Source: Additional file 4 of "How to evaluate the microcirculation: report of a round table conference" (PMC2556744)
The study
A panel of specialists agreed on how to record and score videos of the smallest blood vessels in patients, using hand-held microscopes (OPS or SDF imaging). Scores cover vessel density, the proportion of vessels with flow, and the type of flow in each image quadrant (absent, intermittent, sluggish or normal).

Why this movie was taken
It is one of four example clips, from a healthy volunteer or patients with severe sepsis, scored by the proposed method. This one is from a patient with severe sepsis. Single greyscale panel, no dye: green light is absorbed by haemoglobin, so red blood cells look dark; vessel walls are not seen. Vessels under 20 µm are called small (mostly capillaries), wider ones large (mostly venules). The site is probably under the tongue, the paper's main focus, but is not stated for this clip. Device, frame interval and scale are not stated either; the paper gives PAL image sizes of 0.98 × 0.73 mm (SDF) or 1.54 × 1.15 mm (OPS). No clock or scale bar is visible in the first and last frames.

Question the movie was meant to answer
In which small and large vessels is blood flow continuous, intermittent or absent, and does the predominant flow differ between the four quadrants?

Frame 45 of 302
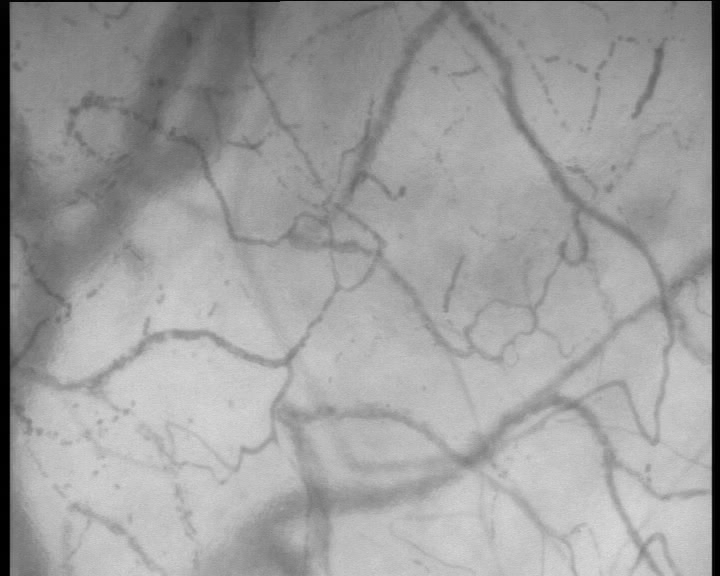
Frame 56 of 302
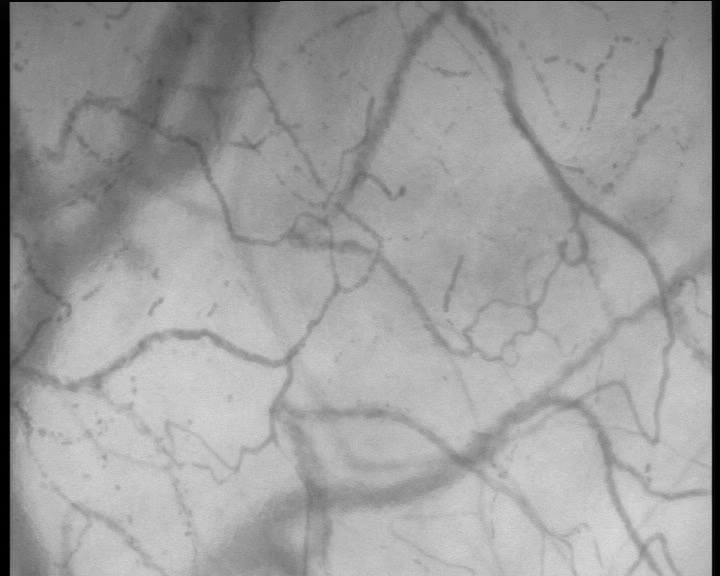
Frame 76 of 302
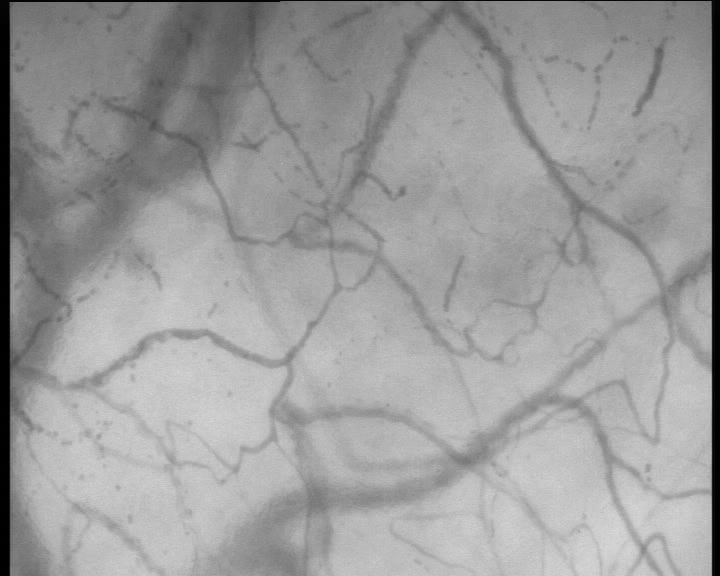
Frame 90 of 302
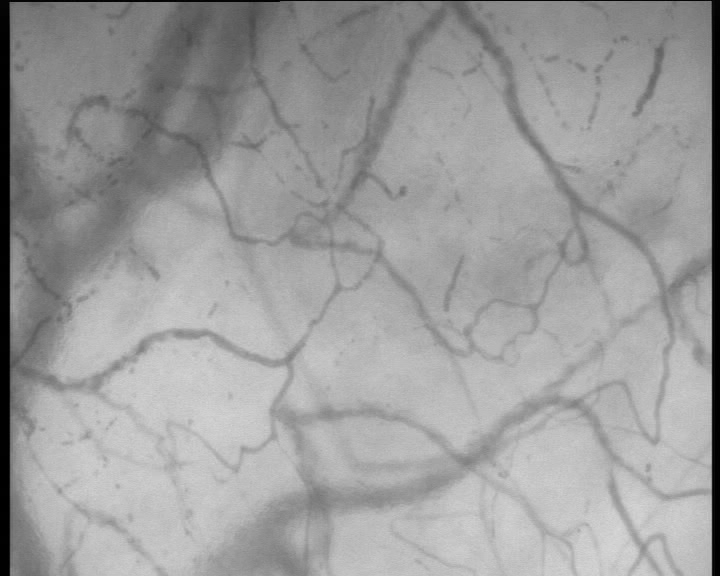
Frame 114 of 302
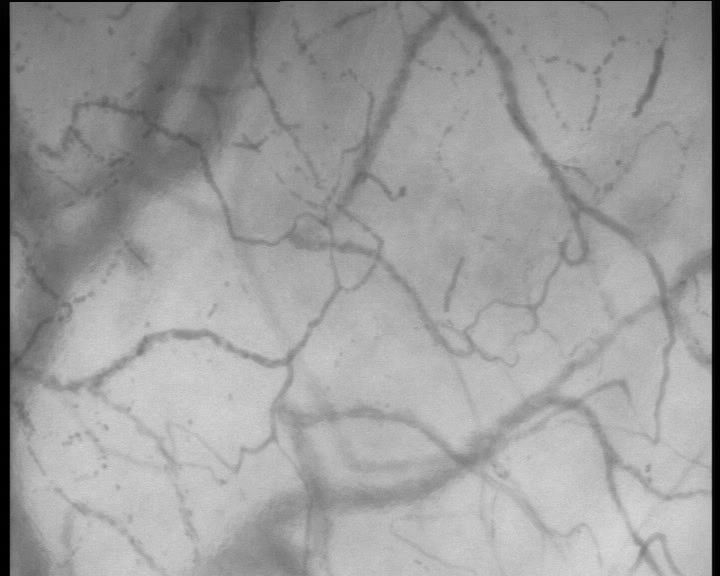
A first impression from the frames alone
Nearly stopped capillaries rock together and provide an internal clock. The notes find synchronous rocking about every 14 frames in separate regions, while fixed columns do not rock. If the file kept the PAL rate of 25 frames per second, this would be about 107 per minute, a plausible heart rate, but the rate is not stated. Rocking without net transport lets flow scores distinguish stopped but connected from disconnected, a class the four-grade flow score does not have. Probe or tissue motion is less likely because nearby fixed columns would move too.

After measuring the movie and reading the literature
Stalled capillary blood rocks with the pulse
In near-stalled capillaries of sepsis patients, rows of red cells rock back and forth by micrometres in step with a faint whole-tissue brightness pulse, very probably the heartbeat, even in one clip where the beat is irregular.

What cannot be tested here comes first: there is no ECG, no pressure trace and no vessel known to be plugged, so neither the heartbeat nor the 'connected vessel' reading is shown directly.

The rocking itself is real. Of 11 vessel paths traced, 6 show rows of red cells swinging to and fro; the other 5 are blurred, too fast, weak or not rocking. All six share a period of about 13.6 frames and a common phase once path direction is allowed for. Swings are 0.3-0.9 pixel in the nearly stopped rows and about 3 pixels in the lower-left row and arch. Two fixed structures move 0.06-0.09 pixel.

It is blood moving inside vessels. Neighbouring rows move in different image directions at the same instant, each along its own vessel. At the one junction tested, two limbs' swings add up to the third's within error (imbalance -0.02 pixel, interval -0.11 to 0.06), with similar widths.

The clock is very probably the heart. Tissue brightness pulses at the same period, 13.58 frames; in the healthy clip the period is 21.9. At the inferred PAL rate these are 110 and 69 per minute. The best evidence is a third sepsis clip whose brightness pulse is irregular. While its row is slow, row velocity follows that pulse beat by beat (r -0.77; none of 1,000 surrogates as large), also with brightness taken away from the row, and hardly follows image motion. That window was chosen by eye, and over the whole clip, with its fast flow, the link is lost. Another sepsis clip has 2 stalled rows rocking in a regular pulse. In all, 2 of 3 other clips repeat it; the healthy clip offers no suitable row.

Two points in the reader's account fail. The rows mostly do have net transport: several creep, and two flow on between backward swings. And rocking does not yet separate connected from plugged vessels. Local squeezing by pulsing tissue remains possible, and some isolated dots at lower left rock slightly. In one limb the swing fades from 0.92 to 0.08 pixel toward the tip, so that limb must stretch, leak or compress.

The source paper scores these quadrants as absent flow; its text by keyword and its three figures show no rocking. Cardiac pulsation of flowing capillaries is known. What is left as new is near-stalled sublingual rows following the tissue pulse of the same clip, regular or not.

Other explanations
1. Probe or whole-tissue motion, about 3%. For: synchronous 0.06-0.09 px residue in fixed structures. Against: rows move up to 50 times more, along different axes, and balance at a junction; in S3 image motion hardly correlates with row velocity.
2. Local pulsatile squeezing of the vessels by tissue or a neighbouring large vessel, about 20% as main drive and likely as a contributor; it would be cardiac but would undo the 'connected' reading. For: some lower-left dots rock up to 0.4 px; tissue pulses everywhere. Against: column and stick beside moving rows stay nearly still.
3. Camera, light or codec rhythm, under 1%. For: main and S2 have nearly the same period. Against: S1 is 21.9 frames, S3 is irregular, borders show no line.
4. Ventilator, about 1%: 110/min is fast for ordinary ventilation and S3's pulse is irregular.
5. Vasomotion: far too slow for about half a second; rejected.

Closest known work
PMC10708758 (passages read) is nearest: it says capillary velocity inherits cardiac pulsatility, quotes 20-500 µm/s peak to peak, and lists nailfold velocity and video-capillaroscopy papers (Butti 1975, Hahn 1996, Volkov 2017; not opened). Same: heart-rate modulation of capillary flow and its relation to the brightness pulse. Different: flowing capillaries and microchannels; it also says capillaries are not elastic.
PMC6584696 MicroTools (passages read): sublingual space-time plots of no, intermittent, sluggish and normal flow. Same imaging; no returned passage on pulsation.
PMC3224481 (passages read): stopped and intermittent capillaries in sepsis; no oscillation passage.
PMC13334891 (passages read): brain capillary stalling; no oscillation in stalls found.
PMC6005996 (search result only): imaging photoplethysmography.
Left as new: rocking of near-stalled sublingual rows, matched to the tissue pulse from the same clip including an irregular one, and flow balance at one junction. Ten searches of open titles and abstracts found none; older closed literature was not reachable.

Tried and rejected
Registration making the rocking: rejected, as it is in raw tracking and whole-field registration. My first verdict that S3 shows no rocking: overturned, because a single-period test misses an irregular rhythm (33 against 41). A weak 13.3-frame peak in healthy S1 (1.13 times background): treated as noise. Circular-shift nulls in the main clip are uninformative because both signals are periodic. Single-mark drift tracking jumps in places, so net displacements are rough. S2's vertical line, loop and other paths showed nothing. One guessed paper id was unrelated.

